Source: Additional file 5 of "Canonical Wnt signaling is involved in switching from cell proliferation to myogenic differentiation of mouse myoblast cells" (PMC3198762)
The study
The authors use C2C12 cells, a mouse myoblast line that can form muscle fibres when serum is lowered. They overexpress different Wnt ligands or add small-molecule inhibitors, and examine proliferation, migration, differentiation and beta-catenin.

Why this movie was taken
It is the control in a scratch assay comparing cells transfected with Wnt3a, Wnt4, Wnt5a or eGFP. These cells received an eGFP-expressing plasmid. Two days after transfection, the monolayer in a 35 mm dish was scratched with a toothpick to leave a cell-free strip. The movie is a single greyscale phase-contrast view; eGFP fluorescence is not displayed, so transfected cells cannot be told apart. Images were taken every 5 min for 16 h. The file holds more frames than that interval implies, so some are probably repeated or blended and time per frame is uncertain. No scale is given.

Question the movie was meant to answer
How do control myoblasts at the edges of a scratch, and the cell-free strip between them, behave over the recording, as a baseline for the Wnt-expressing cells?

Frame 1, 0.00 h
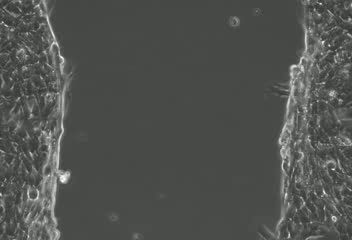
C2C12 myoblasts are single-nucleated muscle precursors that crawl on the dish and, when confluent, hold their neighbours through M- and N-cadherin (PMC12856500), contacts that also tie up part of the beta-catenin pool. Scratching removes those neighbours from one side of the border cells. In other wounded cultures, border cells respond by polarising toward the space: Rac-driven actin assembly pushes out lamellipodia, new integrin adhesions grip the substrate, and myosin pulls the rear along. Myoblasts are more mesenchymal than epithelial cells, so they may advance as loosely joined individuals rather than as a tight sheet. This eGFP control sets the baseline pace and style of that response, against which Wnt effects can be judged.

At the start, the two monolayers are densely packed and the strip between them holds no attached, spread cells, only a few rounded, out-of-focus bodies that are probably dislodged cells or debris. Both margins are phase-bright, meaning they are thick: the left edge is mostly smooth with one bright clump, while the right edge is a lumpy lip of piled or loosened cells. The toothpick probably pushed up the sheet, and released tension may have let it recoil. Border cells lie largely parallel to the cut. Migration has barely begun, although a few thin processes already reach into the space, mostly from one margin; these could be early protrusions or strands left by tearing.

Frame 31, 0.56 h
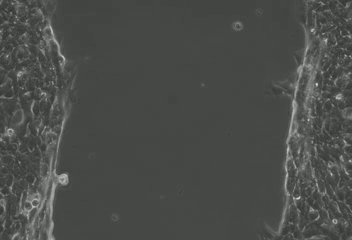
The sheet margins are tightening before the cells migrate. The irregular lip of the right-hand margin flattens over this half hour into a nearly straight line, and its middle stretch draws back slightly from the space, so the gap is not yet closing. Border myoblasts lying along the cut are probably contracting through actomyosin and pulling loosened, weakly attached cells back into line. Passive recoil of the torn sheet, or shedding of damaged material, could contribute.

Meanwhile, a few border cells are starting to protrude. The process cluster on the right stays in place but spreads into broader, flatter blades, a small process appears just above it, and faint extensions fan out from the opposite margin. This remodelling favours living protrusions over torn strands, probably driven by actin assembly and new adhesions. No cell body has clearly left either sheet, so protrusion is still local while tension keeps most of the border straight.

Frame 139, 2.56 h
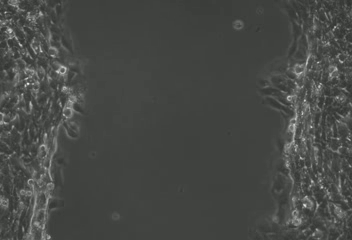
Border myoblasts have switched from isolated protrusions to crawling out of the sheet, and more of both margins now take part. On the right, the process cluster has become a group of elongated cells pointing across the cut, which supports living protrusions over torn strands. Flat, thin cells then appear beyond the lower right margin. On the left, pointed blades emerge midway along the border and broaden, while the upper bright edge breaks up as cells spread past it.

The remaining bright ridges stay put or draw back slightly, so these cells are advancing ahead of the thick edge, perhaps from beneath it, rather than carrying it forward. Rac-driven lamellipodia and new adhesions probably provide the traction, overcoming the edge's contractile restraint locally. The lower left border still lags. The fronts have gained little ground, so this is mainly recruitment and spreading.

More rounded, bright cells dot the sheets; division, injury or weak adhesion could each explain them.

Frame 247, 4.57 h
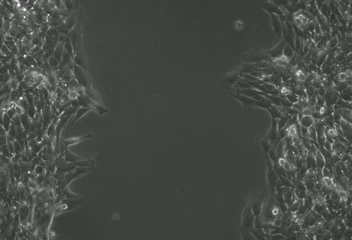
Border myoblasts have moved from recruitment to real advance, the thick edge is dissolving into the migrating front, and at least one border cell probably divides there. Beside the left blades, a cell rounds into a sphere by 2.6 h, becomes a tight pair by 2.8 h and flattens by about 3.1 h, where a pointed left front then extends. This sequence fits mitosis followed by daughters rebuilding their adhesions.

On the right, the bright ridge fades within about the first hour while cells behind it spread and turn from lying along the cut to pointing across it. The left ridge breaks up later, leaving only a remnant low down, where the border that lagged has now sent out several spikes. The ridge cells probably flatten onto the dish as new adhesions form, though some may detach.

The right-hand group advances steadily as a wedge of aligned spindle cells still joined to the sheet, so followers are probably streaming behind leaders. The left front is more individual. Just off its border, a flat body narrows to an hourglass and parts by 3.8 h into two spindle cells, linked briefly by a thread; they may be daughters, or two neighbours pulling apart. Smooth inward curves between protrusions suggest tension between anchored leaders. The strip has narrowed unevenly and remains open.

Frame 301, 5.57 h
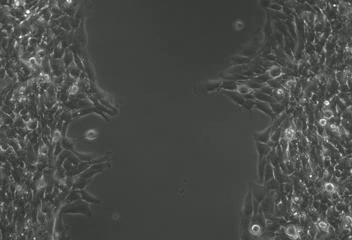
The right-hand myoblasts are now advancing under a single dominant leader. The wedge sharpens as one cell pushes a long, flat blade well ahead of the rest, while the followers stay connected, spread apart and fill the notch along its upper flank. The last bright clump there disappears early in the interval. Leader traction, follower crawling and relief of crowding probably act together. The recessed border below creeps forward only slightly, so the strip narrows mainly where cells point across it.

On the left, separate points also advance, and the lower spikes broaden into blades with cell bodies behind them. One protruding spindle cell instead shortens over the hour into a bright, rounded body near its former tip, tethered to the sheet by a thin strand. It has probably lost adhesion or entered mitosis.

Two large round cells appear late within the right wedge. Their clean outlines suggest mitotic rounding, so migrating cells may still be cycling, but no daughters are visible yet.

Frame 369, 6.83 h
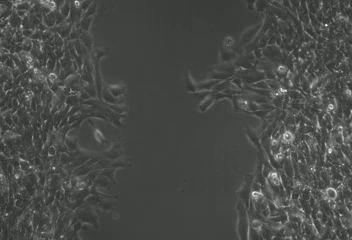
The control myoblasts are now dividing while they close the wound. Along the lower right margin, two spheres each turn into a tight doublet, at about 6.4 h and 6.6 h, after roughly 15 minutes or more of rounding. That speed suggests mitosis and cytokinesis, though injury could still explain some of the other bright cells. In the right wedge, the evidence is weaker: a large rounded cell shrinks to a sphere, lengthens over a paler, pointed half at about 5.9–6.1 h and leaves one small round cell, which could be a division with one daughter spreading at once. A second small round body beside it appears earlier, from about 5.7 h, so it is not that cell's daughter.

The wedge's leading tip slows, while the cells just behind it catch up and broaden the front. The foremost cell's blade widens into a crosswise fan, and a second cell pushes out a blunt tip below it, with taut concave edges between them. Leadership is probably shared as followers find open substrate and build their own lamellipodia.

On the left, new flat blades widen the upper point and the lower spikes merge into a broader front. The tethered cell elongates without a clear doublet, so detachment and re-spreading now seems likelier than mitosis. The recessed lower right border gains little, and the strip remains open.

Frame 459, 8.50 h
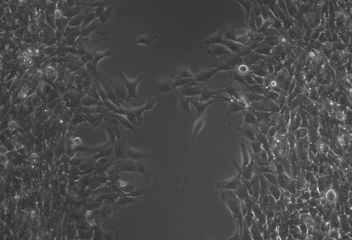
The control myoblasts have nearly bridged the wound at mid-height. The left cells, previously slower, move out in a group after about 7.7 h, while the right leader spreads a thin, flat lamella toward them. Their tips are now less than a cell length apart, but contact is not clear.

Cohesion is loosening as they advance. A spindle cell leaves the upper left border and crosses alone, and another is slipping from the lower flank of the right wedge. Traction has probably overcome their cadherin contacts, as expected of mesenchymal cells. The tethered cell rejoins the rim of its bay, supporting loss of adhesion and re-spreading, and neighbours begin to bridge the bay's mouth.

The lagging lower right border now sends out blades, so its delay was not a fixed inability to migrate. Bright cells there flatten. In one doublet, one half fades into the sheet by about 6.9 h while the other stays behind as a single round cell about two thirds as wide as the original sphere, so the daughters probably re-adhere at different times, which supports division. A large oval cell deeper in that sheet stays rounded throughout, too long for ordinary mitosis, so it is probably arrested or dying.

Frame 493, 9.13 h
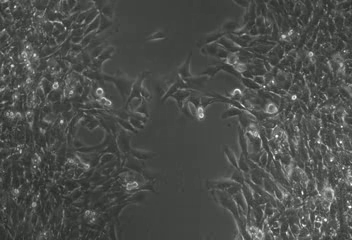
The control myoblasts keep dividing while they migrate, now with much clearer evidence. The spindle cell slipping from the right wedge shortens into a sphere within about 20 minutes, draws back toward the wedge, and becomes a tight doublet by 9.1 h. This sequence fits mitosis: the cell probably gives up most of its adhesions, rounds under cortical actomyosin tension, then splits. Other cells near both borders round into pairs, including one in the lower left front, while a round cell on the right margin appears and flattens again. Death could mimic single rounding, but less easily this sequence.

Division temporarily takes these cells out of crawling. At mid-height the right leader's thin lamella pulls in and a new process points upward, so the bridge stalls just short of the left cells. Lower down, blades advance from both sides, and neighbours have enclosed the left bay as a rounded hole.

The large oval cell finally loses its crisp outline, so my suggestion of arrest or death is less secure.

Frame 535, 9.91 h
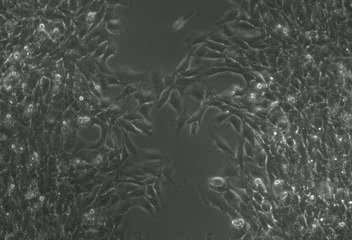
The control myoblasts now appear to bridge the wound at mid-height, while newly divided cells return to the front. Thin left-hand processes reach the right leader's group, leaving open space above and below, although phase contrast cannot show whether they touch, overlap or have formed cadherin junctions. Cells also fill the notch above the leader, joining its upward process to the upper right border.

The right-wedge doublet flattens within about 10 minutes and is then replaced by spread, pointed cells reaching down into the strip, which strengthens the division reading. Left-hand doublets also flatten by about 9.6 h, and the lower left front advances. Re-adhesion through integrins and fresh actin protrusion probably drives this recovery.

The lower right border, meanwhile, loses a blade as its cell rounds near the end, and a nearby round cell becomes irregular, perhaps dividing. The lone cell turns and crawls toward the upper right, so it can steer without its neighbours.

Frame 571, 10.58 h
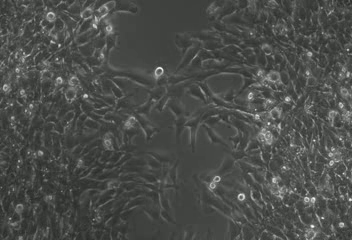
The control myoblasts consolidate the mid-height bridge while division continues at the front and deep in the sheet. Cells from both borders now line its upper side as one smooth arc, which suggests that linked, contractile cells share tension across the wound, although junctions are not visible. Behind the fronts, spreading neighbours fill the enclosed left bay, while a hole in the right wedge persists between taut cells. The lower left front also edges forward, leaving a narrow channel below the bridge.

The cell that lost its blade at the lower right border gives the clearest division so far: it is round by 10.0 h, elongates by 10.25 h and is a doublet by 10.36 h, with both daughters still unspread. Another doublet forms far inside the right sheet, so cycling is not confined to the wound edge. New round cells on the bridge and lower right border may be entering mitosis.

The lone cell crosses to the upper right border, shortens and merges into it, showing that separation from the sheet can be temporary.

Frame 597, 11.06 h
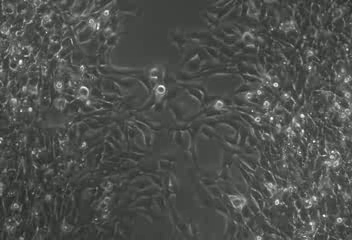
The control myoblasts complete a division on the bridge itself while the wound front changes little. The round cell I suspected of entering mitosis on the bridge's upper rim becomes a doublet by 10.75 h, and both halves dim as they flatten from about 10.9 h. A neighbour just below rounds by 10.9 h and is still round, yet the bridge stays continuous, so surrounding cells probably carry the tension when one loosens its adhesions.

At the lower right border, the daughters of the clearest division flatten one after the other within about 15 minutes, probably by rebuilding integrin adhesions. The nearby round cell tightens, then shows a faint cleft from about 10.7 to 10.8 h before it loosens and spreads into a broad, angular outline. It never parts into two clear halves, so mitosis remains possible but unproven. Deep in the upper left sheet, another round cell splits cleanly into a pair that starts to flatten within about 15 minutes.

Below the bridge, a slender right-hand cell extends down toward the lower right border, beginning to enclose another pocket. The upper gap and lower channel remain open.

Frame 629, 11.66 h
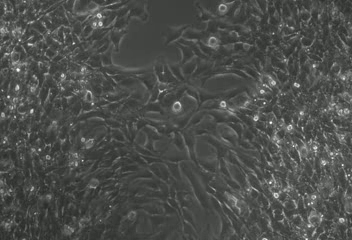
The control myoblasts are now closing the lower channel, partitioning it instead of advancing along one straight front. Elongated cells below the bridge bound rounded pockets and now run down much of the former channel. Compression blurred the earlier frames, so this filling may look faster than it was, and smooth patches near the bottom could be bare dish or thin lamellae. Traction along these cells probably draws the sides together, while shared tension rounds the pockets.

The upper gap narrows mainly near its top, where a left-hand blade extends; lower down it keeps a smooth, concave rim.

The rounded bridge cell divides within the bridge: it lengthens by about 11.14 h, is a clear doublet from about 11.17 to 11.32 h, and by 11.5 h has flattened into thin, branching outlines. Its daughters therefore rebuild adhesions in roughly 10–15 minutes, beside the pair from the earlier division on the same rim. Another bridge cell rounds up by about 11.5 h, and two more round at the upper right border by 11.66 h. These probably include mitotic entries, but no daughters are visible yet. The bridge stays intact throughout.

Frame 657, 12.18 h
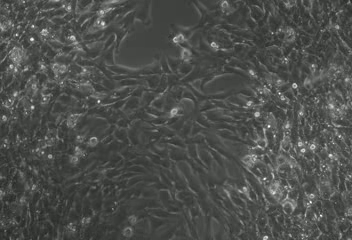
The control myoblasts are dividing at several points around the remaining gap, and this temporarily costs them ground there. On the upper right border, the cell whose blade reached into the gap pulls in, is a sphere by 11.92 h and lengthens into an irregular pair by 12.18 h; without its blade, that rim becomes more concave. This fits mitotic rounding, with most adhesions released. Of the suspected mitotic entries, the bridge cell becomes a doublet by 11.82–11.92 h and then dims, and the larger upper-right cell becomes a smaller pair by about 12 h, which strengthens both mitotic readings.

The bridge still holds. Below it, spreading neighbours crowd out most of the rounded pockets, leaving curved arrays of aligned cells, though compression makes the timing uncertain. The oval hole in the right wedge persists.

Large, hazy, granular cells become prominent in the lower right sheet. They could be swollen, injured cells or cells piled above their neighbours; none shows a clear division.

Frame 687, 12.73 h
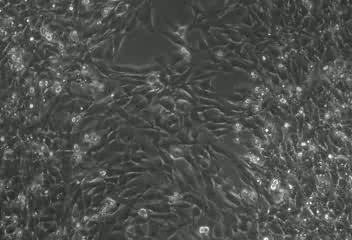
The control myoblasts along the upper gap are recovering from division and spreading again, while others round up. In the right-border pair, one half loses its outline by about 12.4 h and the other by about 12.6 h, together leaving a star-shaped, spread patch. This staggered recovery fits daughters rebuilding integrin adhesions and protrusions one after the other. Just below them, a different rim cell rounds up by 12.25 h, lengthens by about 12.5 h, then dims along the rim by 12.73 h without clear daughters; it may have divided or simply re-spread. The gap shrinks only modestly, and a compression refresh in the last frames makes the filling of its right rim unreliable.

In the former channel, a cell becomes a sphere by 12.45 h and a tight doublet by 12.73 h, strong evidence that cells keep cycling after the wound has filled locally. On the bridge, one bright cell flattens while another rounds by 12.64 h and then looks irregular, without clear daughters; the bridge holds.

In the lower right sheet, one hazy ring disappears, while a bright figure-eight emerges nearby, so mitosis there is now possible.

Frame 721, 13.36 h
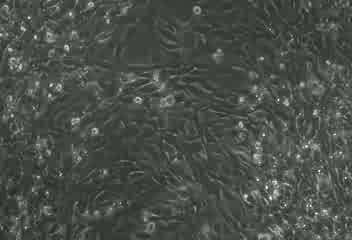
The control myoblasts are dividing in the tissue that now fills the wound, while the open space shrinks further. Two large spheres are present by 12.84 h, one just below the bridge and one in the former channel; both are doublets by about 13.05 h. The lower pair flattens by 13.25 h, whereas the upper one only begins to stretch and dim, so daughters probably rebuild their adhesions at different rates. The earlier channel doublet leaves a single small round cell, consistent with one daughter spreading first.

The upper gap loses between a third and a half of its area from about 12.8 to 13.3 h. Its lower right corner changes little, but flat right-hand cells gradually extend across its upper right part and leave a narrower, straight-sided space, while the bridge rim stays smooth and probably under tension. A cell rounds near the top of the gap by about 13.25 h. The right-wedge hole also narrows.

In the lower right sheet, the figure-eight becomes a granular cluster with no clearly spreading daughters, making injury or piling at least as likely as mitosis. Compression blurs the last frame, so its apparent filling is unreliable.

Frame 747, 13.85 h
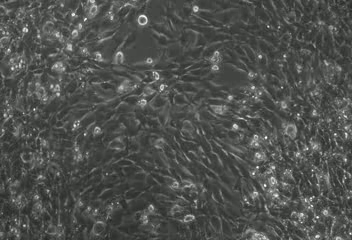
The control myoblasts keep cycling in the nearly filled wound, and the remaining gap still narrows while cells around it round up. A cell at the top of the upper gap becomes a large sphere between 13.44 and 13.53 h, about one imaging interval, and is still undivided at 13.85 h. This suits a cell held in mitosis under cortical tension, though no daughters are visible. The cell that rounded nearby by 13.25 h looks paired by about 13.6 h, then only one small round body remains, so one daughter has probably spread. A bridge cell rounds by 13.61 h, is doubled by about 13.75 h and then dims. Flat edges draw in around the gap's top and sides, so it loses perhaps a third of its area, although compression and the rounded cells on its rim make the amount uncertain. The left rim gains a rounded cell late.

The right-wedge hole stays open, so its earlier narrowing did not continue. The former channel holds closely packed, parallel spindle cells, probably aligned by crowding and contact guidance; no fusion into myotubes is evident.

The lower-right granular cluster breaks into small rings without spreading daughters, still favouring injury or piling.

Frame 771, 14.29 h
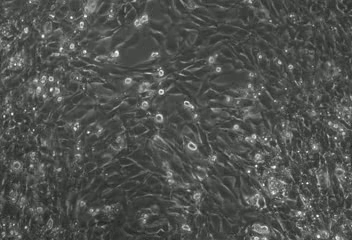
The control myoblasts are in a burst of division within the tissue filling the wound, while the remaining gap hardly closes. The large sphere at the top of the gap splits into a pair between 14.00 and 14.07 h, after about half an hour of rounding. This confirms the suspected mitosis; its daughters remain bright and have not clearly spread.

Below the bridge, several cells become spheres between about 14.0 and 14.14 h. One narrows into a constricted pair by 14.29 h, another lengthens into an oval, probably approaching cytokinesis, and a third stays round. A compression refresh near 14.07 h makes their rounding look more abrupt. Dividing cells probably loosen their adhesions while neighbours keep the tissue continuous.

The left-rim cell rounds by 13.92 h, then becomes smaller and irregular by 14.29 h, so division there is unproven. A thin cell edge now crosses part of the upper gap, but its lower rim stays smooth. The right-wedge hole looks narrower, within a blurred area.

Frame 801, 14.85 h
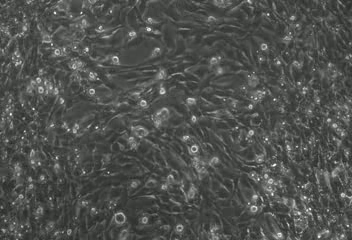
The control myoblasts are finishing the division burst and re-spreading, while others enter rounding and the upper gap stays nearly stalled. The bright pair at its top dims by about 14.4 h, so those daughters probably flattened quickly by rebuilding adhesions. Below the bridge, the third sphere becomes a doublet by about 14.4 h and gives way to broad, flattening outlines by 14.85 h, completing a likely mitosis. The constricted pair leaves one small round body, consistent with staggered spreading. The oval cell looks lobed at about 14.40–14.48 h, then leaves a clean sphere narrower than the original, with a separate small bright body beside it. This fits an unevenly recovering division, although blebbing or a passing neighbour could look similar.

In the left sheet, a cell rounds by 14.66 h, looks doubled by 14.76 h and then flattens. A large sphere also appears in the lower filled wound by 14.85 h, possibly entering mitosis.

The left-rim cell stays single and round, so division there remains unproven. Cell outlines now occupy much of the right-wedge hole, supporting its renewed narrowing.

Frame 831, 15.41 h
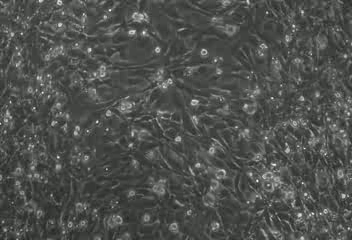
The control myoblasts divide in another wave in the tissue filling the wound, while the small upper gap narrows again. The large sphere low in the filled wound lengthens by about 15.2 h and is a doublet by about 15.26 h, so the mitosis I suspected is now well supported. A sphere above the gap, one left of the bridge's underside and one in the former channel also form pairs by 15.41 h. The smaller sphere left by the lobed cell dims by about 15.1 h, as expected if it is a late daughter rebuilding its adhesions, though its partner cannot be followed with certainty.

The broad outlines below the bridge open into thin spindle processes, consistent with renewed adhesion and protrusion. Beside them a smooth patch appears, with processes converging at its upper tip; traction may have opened a hole, or a thin lamella may cover it.

The left-rim cell loses its round outline by about 15.1 h and that rim moves inward, probably by flattening, though a compression refresh exaggerates the jump and blurs the final gap.

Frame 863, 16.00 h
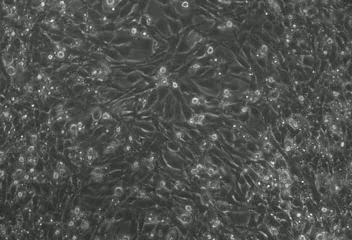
The control myoblasts end the recording with most of the wound filled but a small upper gap still open, as the last division wave gives way to re-spreading. The pairs above the gap, beside the bridge's underside and in the former channel dim and lose their outlines by about 15.8 h, probably as daughters rebuild adhesions. A round cell on the gap's right rim also flattens into a thin, curved edge, and from about 15.7 h a slender process reaches in from the left rim. The gap keeps its concave outline and shrinks only slowly.

The smooth patch below the bridge is not a hole as I suggested: slender processes fan across it from 15.5 h, converging on bright cells at the tip. Compression probably hid them, and traction toward that focus may align them.

Cycling continues: below the bridge, a cell rounds by 15.8 h and looks lobed by 16.0 h, probably dividing. The control baseline thus combines loosely cohesive migration with repeated division, which may help fill the wound; no myotube formation is evident.

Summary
C2C12 myoblasts close this wound as loosely joined crawling cells: border cells protrude, probably through actin assembly and new integrin adhesions, and followers stay partly linked. At 0 h thick margins face a strip without spread cells. Margins first tighten (0.56 h), then border cells protrude and the bright ridges break up (2.5–4.6 h). A right-hand wedge leads by 5.6–6.8 h, while the left advances as separate points and later as a group; about half the open area is gone by 7.5 h. Opposing cells appear to bridge the middle by about 9.9 h, and the lower channel largely fills between 11.1 and 12.7 h, though compression blurs that timing. Round cells become doublets and re-spread repeatedly, at the left border already by 2.8 h, along the lower right margin from 6.4 h and on the bridge itself by 10.75 and 11.2 h, so cycling runs alongside closure and continues after it. Division probably adds cells but briefly costs the dividing cell its grip. At 16.0 h cells fill most of the strip, leaving a small upper gap. Myotube formation is not evident.

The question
The movie answers the question clearly for this field: control myoblasts cross and nearly fill the strip within the recording. Margins are separate at 0 h, uneven fronts advance by 6.83 h, a bridge spans the middle at 11.06 h, and only a small gap remains at 16.00 h. Protrusion and crawling are under way by about 2 h, before the first border division I can follow (2.6–3.1 h), so migration probably starts closure; the contribution of division is not measured. As a baseline it is only partial. One field, no scale, uncertain timing and compression prevent a reliable rate; eGFP-expressing cells cannot be distinguished; and this movie alone cannot show whether any Wnt ligand changes migration.

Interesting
First, the upper gap keeps a smooth, concave lower rim and closes more slowly late on: it shrinks at least fourfold between 10.6 and 13.5 h, then loses little more than half of what is left by 16 h. Linked cells may share actomyosin tension that resists crawling, or local divisions may remove protrusions. The slowing is likely, though it is not a full stop; its cause is unknown. Live actin and myosin reporters, laser cuts of the rim and mild myosin inhibition would test this.

Second, the bridge stays continuous while its cells round and divide, and some daughters re-spread minutes apart. Neighbours may carry the load, and daughters may rebuild adhesions unequally. In other cells, mitosis weakens adhesion to the matrix but strengthens adhesion to neighbours (PMC10104879), which could also keep the bridge whole. I am fairly sure of the sequence. Histone, paxillin and cadherin reporters with traction microscopy would test it; blocking division would show how much it contributes to closure.

Third, small bright bodies and granular clusters become more common in the sheets, most clearly on the left and at lower right, though not steadily: on the left they peak near 5–6 h, dip around 8 h and rise again. They could reflect death, transfection stress, crowding or mitosis. The overall increase is likely, although changing compression affects the count, and the identity is unknown. Annexin V, a dead-cell dye and phospho-histone H3, with untransfected and unscratched controls, would separate these.

